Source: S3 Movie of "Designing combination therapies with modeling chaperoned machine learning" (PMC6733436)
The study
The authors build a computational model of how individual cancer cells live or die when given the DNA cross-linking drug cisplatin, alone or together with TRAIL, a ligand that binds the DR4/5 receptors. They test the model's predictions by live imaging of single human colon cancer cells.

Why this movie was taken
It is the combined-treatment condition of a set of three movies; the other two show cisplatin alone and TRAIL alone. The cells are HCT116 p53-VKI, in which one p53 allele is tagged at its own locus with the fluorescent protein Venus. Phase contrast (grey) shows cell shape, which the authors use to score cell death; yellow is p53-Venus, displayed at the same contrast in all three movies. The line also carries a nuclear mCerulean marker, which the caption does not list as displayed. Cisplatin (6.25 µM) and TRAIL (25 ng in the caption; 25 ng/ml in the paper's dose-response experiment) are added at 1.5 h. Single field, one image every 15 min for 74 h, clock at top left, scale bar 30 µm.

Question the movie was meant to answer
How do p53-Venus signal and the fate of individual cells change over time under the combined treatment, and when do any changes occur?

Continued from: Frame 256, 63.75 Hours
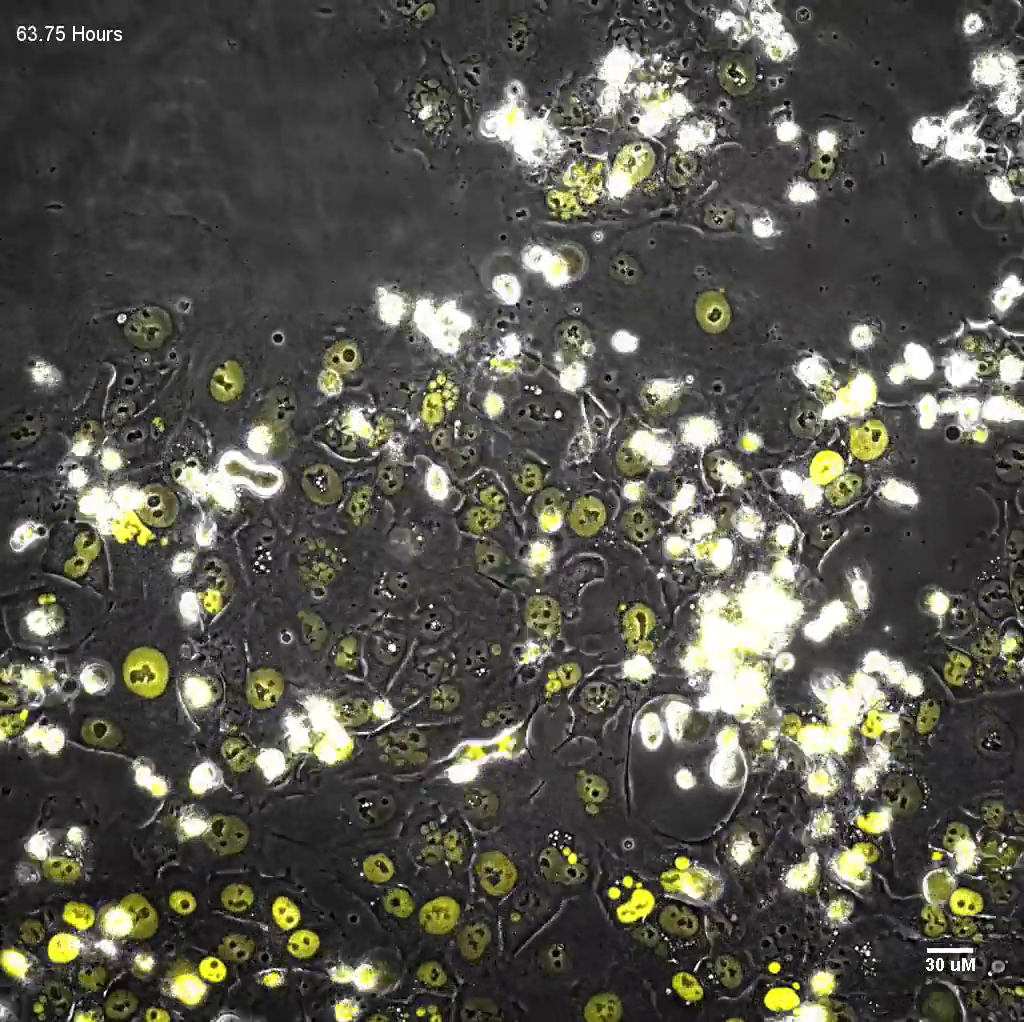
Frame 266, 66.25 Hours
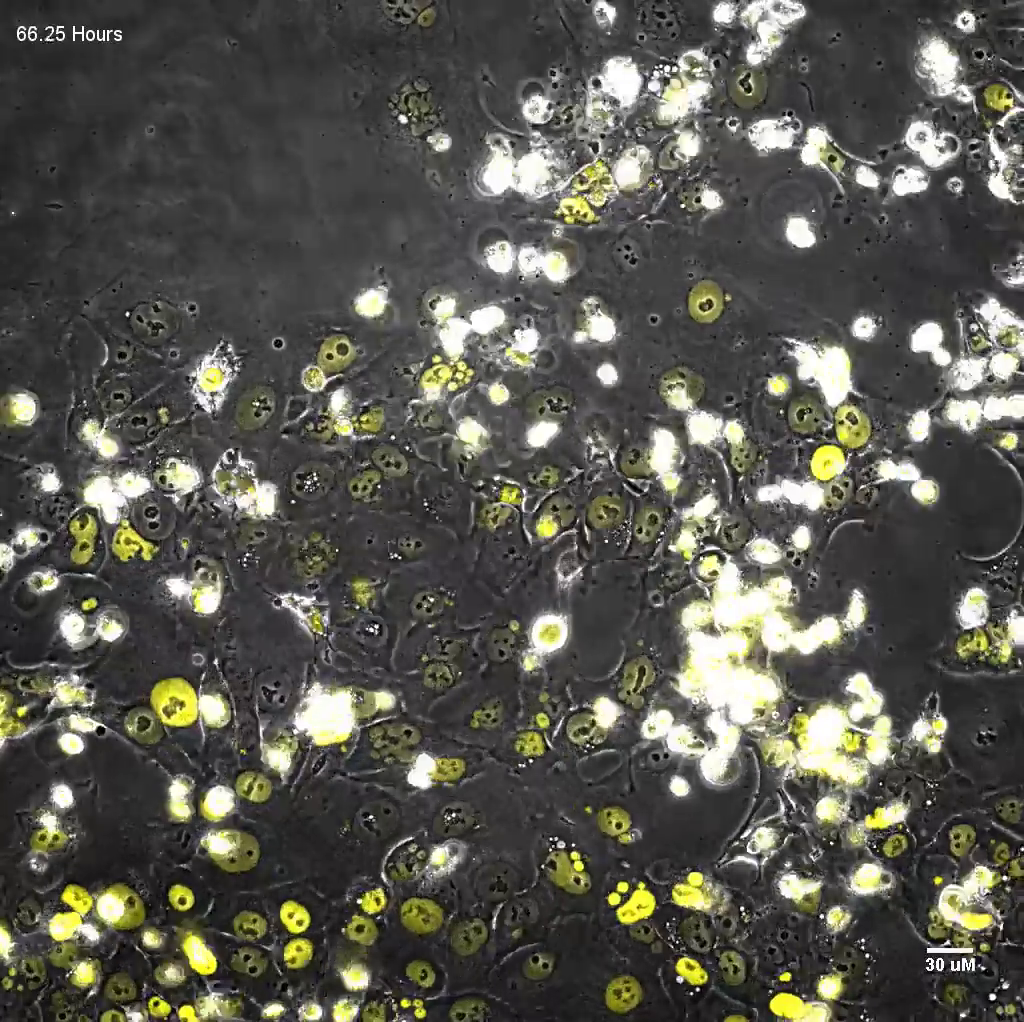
Delayed mitosis now ends badly in one cell, while others die without first rounding up. The left-hand dumbbell, which took about five hours to elongate, loses its smooth outline by 64.25 h and is a ragged, granular p53-positive mass at 66.25 h. No clean daughters are visible, so the division probably failed, with death likely. Nearby, a flat p53-positive cell shrinks by 65.5 h into a granular remnant around a compact, bright nucleus, as in apoptotic condensation. In the upper island, another p53-bright cell turns refractile after 65.5 h, although an overlying body could contribute.

Other mitoses still finish: beneath the stable p53-bright pair, a cell is round at 64.5 h, elongated at 65.0 h and flat by 65.5 h. The lower-middle streak flattens by about 64.25 h into two groups of p53-positive bodies, so it was probably leaving a faulty mitosis rather than dying. In the large island, a p53-positive cell rounds by 64.5 h and stays round, its fate open.

Gaps widen with smooth, curved edges, probably because contracting cells detach and tension pulls their neighbours back. The isolated p53-bright cell persists even though its p53-Venus has roughly tripled since 57.5 h, so p53 level still does not set timing of death.

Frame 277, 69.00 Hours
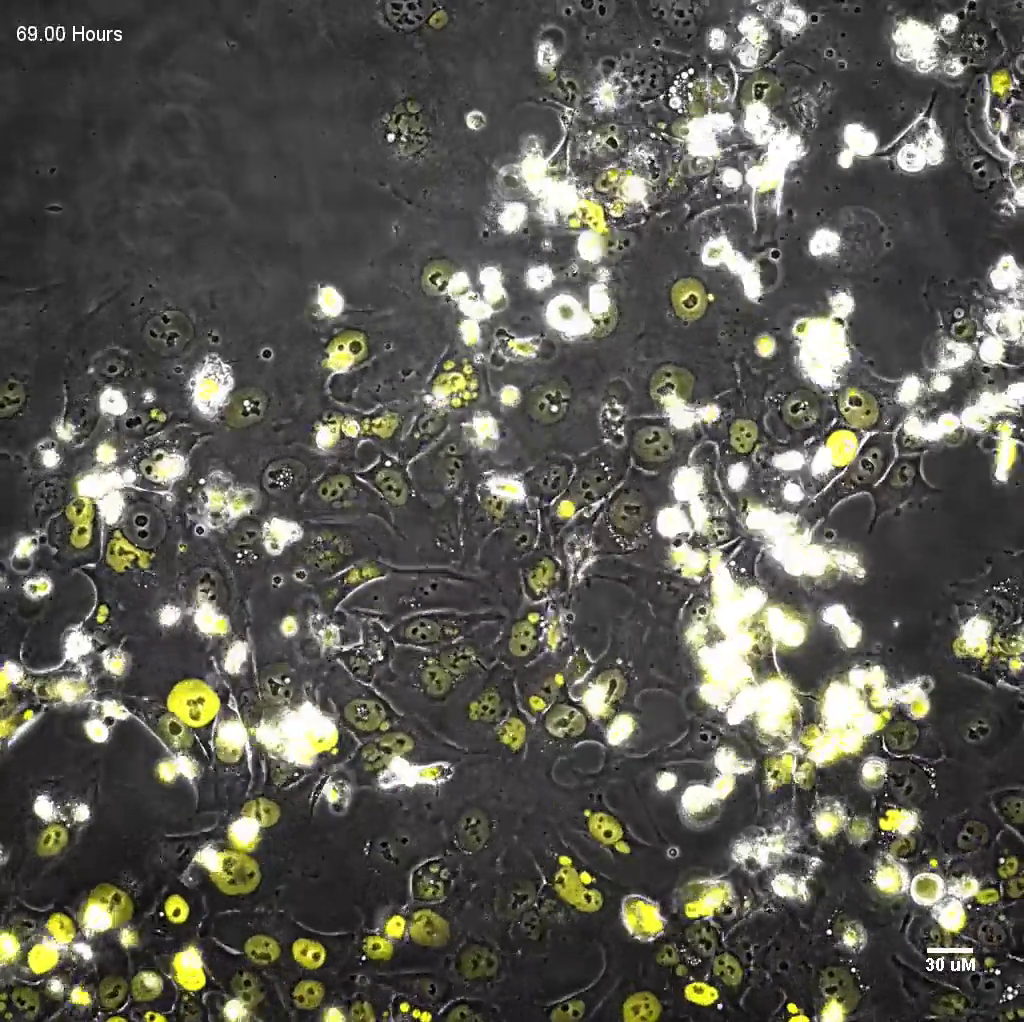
Prolonged mitosis and delayed death keep giving mixed outcomes. The p53-positive cell in the large island, round since about 64.5 h, becomes irregular and apparently doubled by 67.25 h. By 69.00 h flat p53-positive nuclei with small satellite bodies lie in its place. It probably left mitosis with imperfect segregation, although granular remains beside it prevent clean tracking of daughters. A p53-dim lower-middle cell is briefly spherical at 68.00 h and has lost that shape by 68.5 h, a possible division.

Surviving faulty mitosis seems to be only a reprieve for some cells: one p53-bright cell with clustered nuclei in the lower-middle island contracts into a refractile mass from about 68.00 h. Lasting damage signalling or genome imbalance could drive this, but its caspase activity is unknown. On the left, the failed dumbbell's mass breaks into granular bodies, and the nearby remnant with a condensed nucleus never re-spreads, supporting death in both. The isolated p53-bright cell still persists.

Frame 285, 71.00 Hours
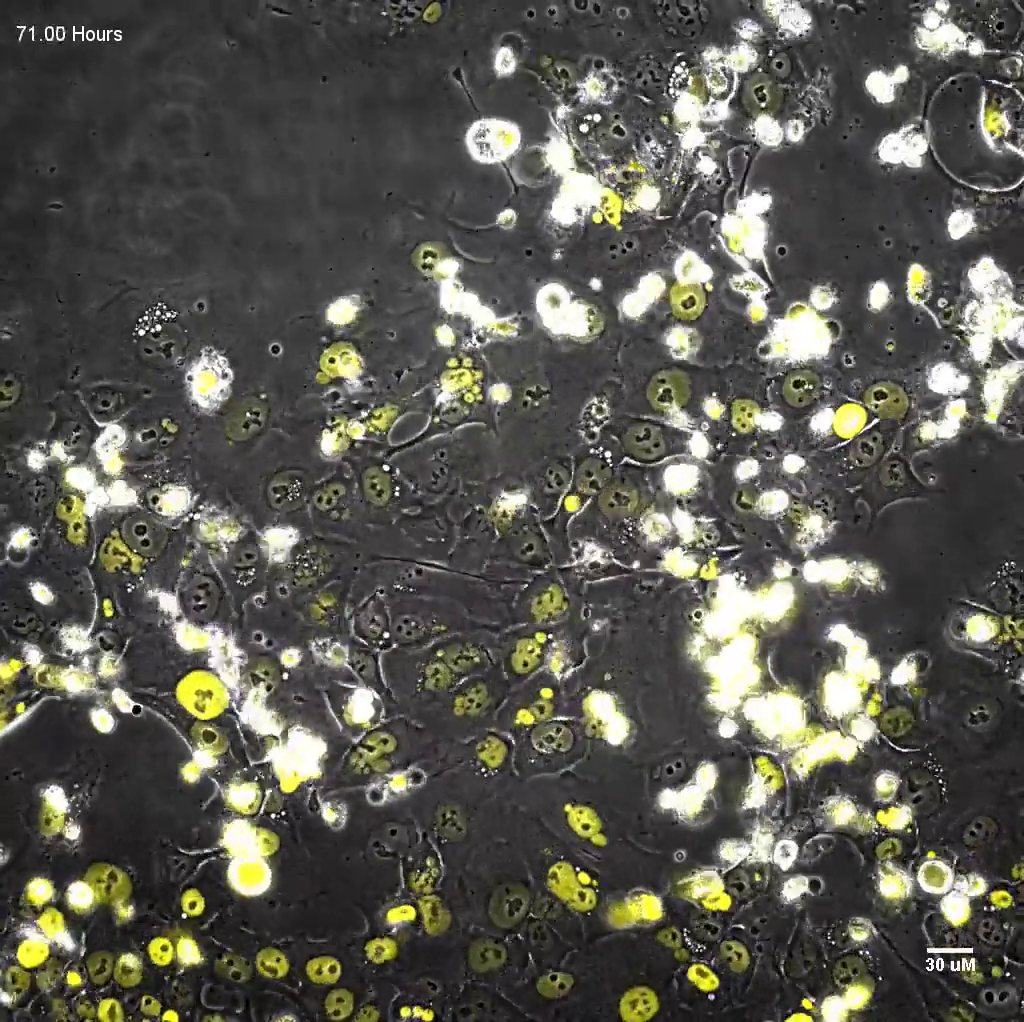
Surviving a faulty mitosis was probably only a reprieve for another cell. The flat cell with many small, dim nuclear bodies at the upper island, probably the one that slipped out of mitosis around 62 h, contracts between 69.25 and 69.75 h. It stays a granular, refractile ball tethered by thin retraction fibres, with a brighter p53-positive spot inside. This suggests chromatin condensation and apoptosis, though another attempt at mitosis is not excluded.

A flat, strongly p53-positive cell at the lower left also rounds up by about 70 h, but it remains a smooth sphere, so mitosis and death are both open. At the upper right margin, a p53-positive cell inflates a huge clear blister while its nuclear signal stays pressed to one side. Loss of membrane or osmotic control probably drives this, as in necrotic swelling.

Most flat p53-positive nuclei, including the isolated bright one, persist without a clear change in signal.

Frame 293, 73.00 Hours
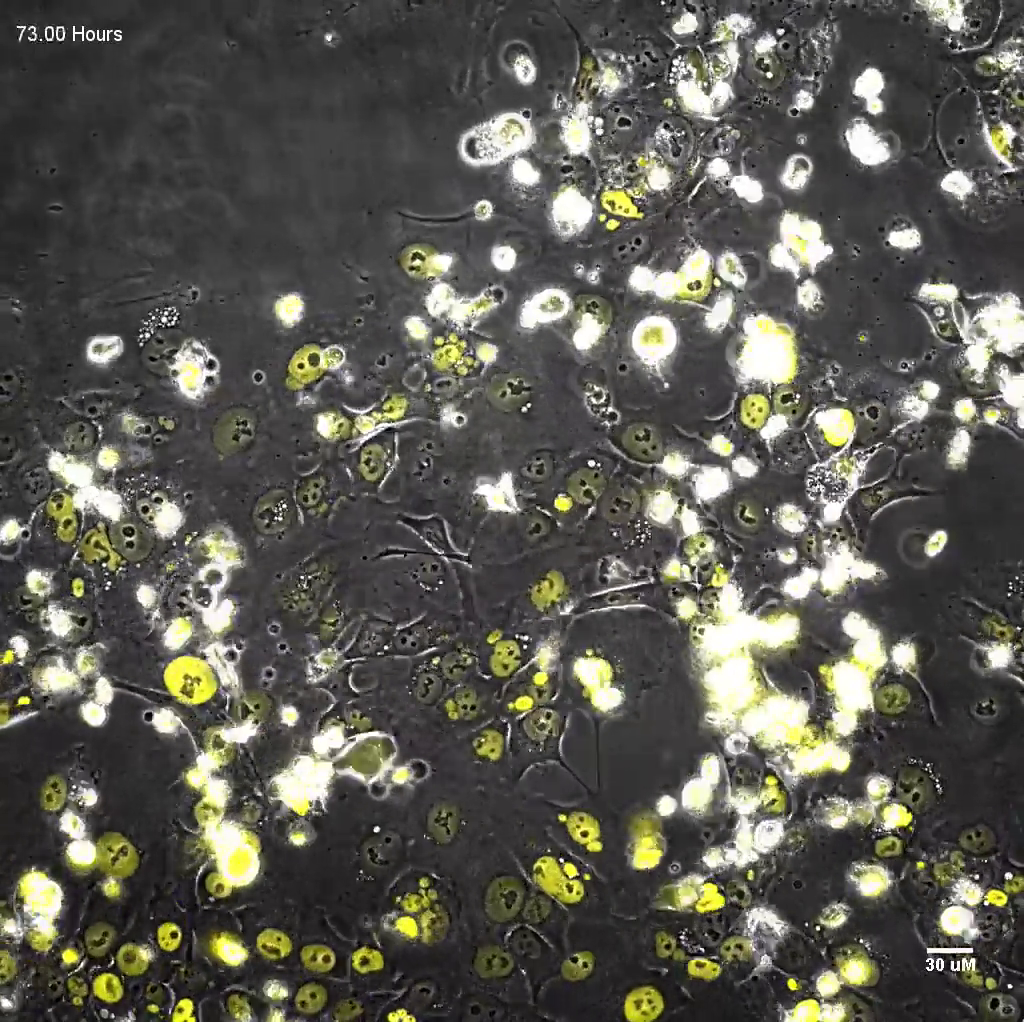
Damaged cells are still entering mitosis more than 70 h after treatment. In the right half of the large island, a flat p53-positive cell keeps a nucleus with clear nucleoli until 72.00 h. At 72.25 h the nucleoli and nuclear edge vanish and p53-Venus spreads into a faint haze, and by 72.75 h the cell is a smooth sphere. The likely cause is nuclear envelope breakdown releasing Venus into the cytoplasm, so the dimming is probably dilution, not loss of p53. At the lower left of the island, a flat p53-positive cell with a lobed nucleus becomes a teardrop evenly filled with Venus by 73.00 h, probably the same step. Just above it, a p53-dim cell is round at 71.25 h, a doublet at 71.75 h and re-spreading by 72.00 h, a probable division.

Death continues alongside: near the right edge, a p53-dim cell collapses into a granular, blebbing mass by 73.00 h. The tethered upper-island ball swells a clear blister, making death more likely than mitosis. The lower-left sphere remains unresolved, and the isolated p53-bright cell persists.

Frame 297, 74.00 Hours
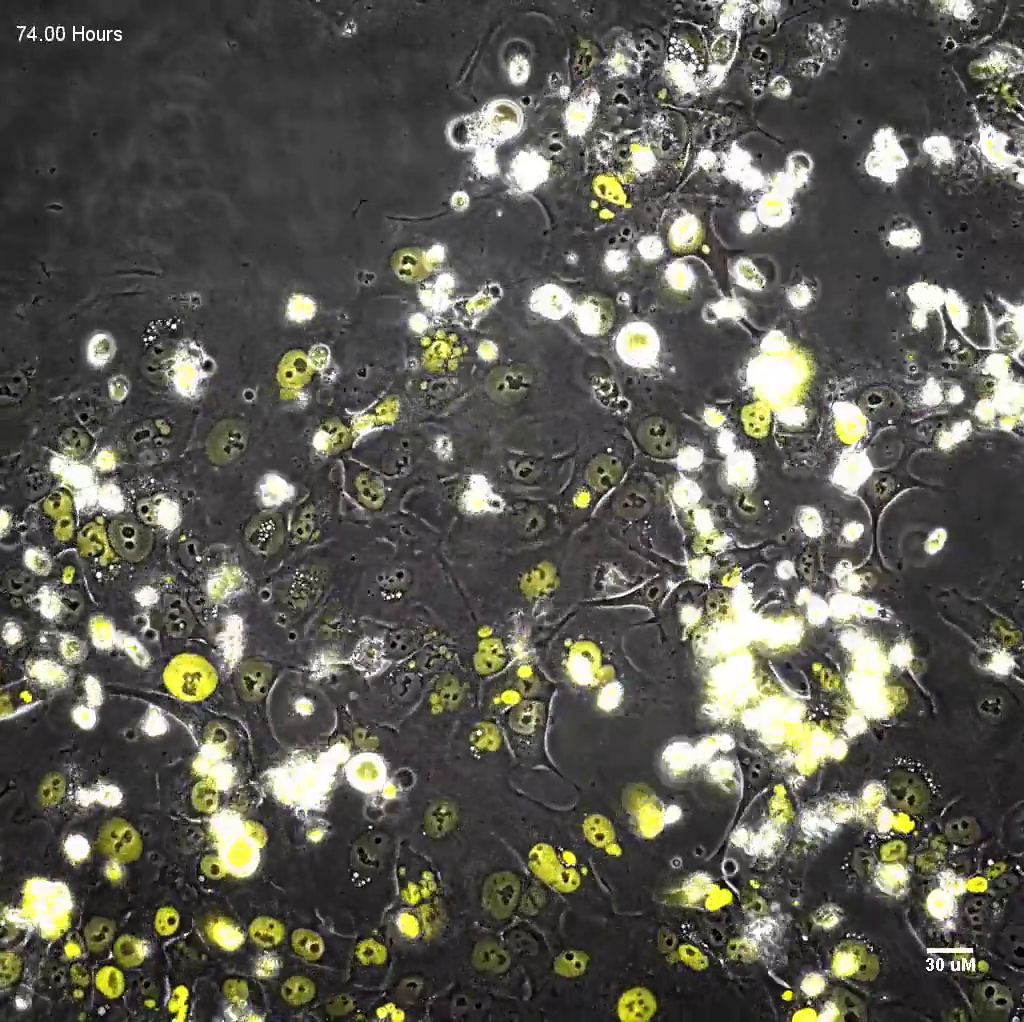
Mitotic entry and death continue together to the end of the movie. The Venus-filled teardrop cell at the large island's lower left becomes a smooth sphere by 73.25 h and stays round, supporting nuclear envelope breakdown before rounding. The sphere in the island's right half is also still round after more than an hour, and the lower-left sphere after about four; neither has divided, so delayed mitosis and death remain possible.

On the island's right side, the p53-dim cell that was already granular at 73.00 h contracts to a triangle by 73.5 h and a compact, refractile body by 74.00 h, completing a death without a mitotic sphere. Above it, a p53-positive cell draws back from 73.25 h beside a widening gap and becomes refractile, its fate open.

Most flat p53-positive cells, including the isolated bright one, persist. Across 74 h, deaths began within hours and never fully stopped, while p53 rose slowly and unevenly; neither high p53 nor mitotic entry alone fixed fate. The single-drug fields fit a division of labour: TRAIL alone gives early corpses, little p53 and a sheet that regrows almost to confluence, whereas cisplatin alone gives few early corpses, then broad p53, enlarged or fragmented nuclei and mounting late death. Each is only one field.

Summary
HCT116 cells received two death-promoting inputs at 1.5 h: cisplatin, whose DNA damage normally stabilises p53, and TRAIL, which normally activates caspase-8. Before treatment the cells divided in flat islands with little p53-Venus, apart from a few bright nuclei. Irreversible blebbing deaths were under way by 4–6 h, some in p53-dim cells. p53-Venus rose more slowly: one edge nucleus was climbing from around drug addition, many were moderately raised by 10.5 h, and many flat cells were clearly positive by 29 h. It then diverged, rising further in most cells until about 60 h but fading in at least one from about 27 h. Deaths continued asynchronously and reached p53-bright survivors by about 40 h.

From about 43 h, p53-positive cells were seen entering mitosis. Some probably divided, some stalled for hours, and others re-spread with micronuclei; several of these died hours later. At 74 h, flat p53-positive cells with enlarged nuclei remained among many corpses. Damage signalling, p21 arrest and imperfect checkpoints probably explain this mixture, but none was measured.

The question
The movie shows timing clearly: baseline p53 is low at 0–1.25 h, death begins by about 4–6 h, p53 is broadly raised by 10.5–29 h, and it stays high but variable to 74 h. Fates diverge: early death (10.5 h), late death of p53-positive cells (42.75–46.25 h), faulty mitosis (44.5–62.5 h) and persistence (74 h). p53 level by eye does not predict fate; in other work the rate of p53 rise, not its peak, separated dying from surviving cells given cisplatin (reviewed in PMC5556027).

The single-drug fields help assign causes. With TRAIL alone, corpses also accumulate early, p53 stays low in most cells and survivors regrow almost to confluence. With cisplatin alone, few corpses appear in the first day, p53 rises broadly by about 20 h, nuclei fragment and death mounts late. Early deaths here are therefore probably mainly TRAIL's, and the p53 response and late fates cisplatin's. With one field each, synergy, death rates and p53 thresholds still need tracked, quantified single cells, ideally with the nuclear marker, because corpses hide cells and add bright signal.

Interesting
1. p53-positive cells enter mitosis and re-spread with clustered small nuclei (43–60 h); one is followed from a single intact nucleus to micronuclei between 42.5 and 44.5 h, then dies at about 48 h. Similar nuclei fill the cisplatin-only field. p21 arrest may be too weak or late, letting cross-linked chromosomes missegregate or cells slip. Confidence is high for the abnormal nuclei and their mitotic origin, moderate for the cause. Test with H2B, p21 and FUCCI reporters.

2. Surviving p53-positive nuclei enlarge: their median projected area roughly doubles between 1.5 and 74 h, and the isolated p53-bright nucleus itself doubles between 44 and 74 h. Cisplatin alone gives a similar increase; TRAIL alone does not. This could mean arrested growth, senescence or extra DNA; cisplatin-treated HCT116 cells can arrest as tetraploid, p21-dependent cells (PMC3613405). Flattening could contribute, and few nuclei were bright enough to measure early. Confidence is high for enlargement, low for mechanism. Test nuclear volume, DNA content, EdU and senescence markers, then wash out the drugs to see whether these cells regrow.

3. Dying cells often inflate clear blisters (12, 29, 71–73 h), probably losing membrane integrity after apoptosis. Caspase-3 cleavage of gasdermin E is one speculative route. Confidence is high for swelling, low for the pathway. Test with a membrane-impermeant dye, a caspase reporter, caspase inhibition and GSDME knockout.

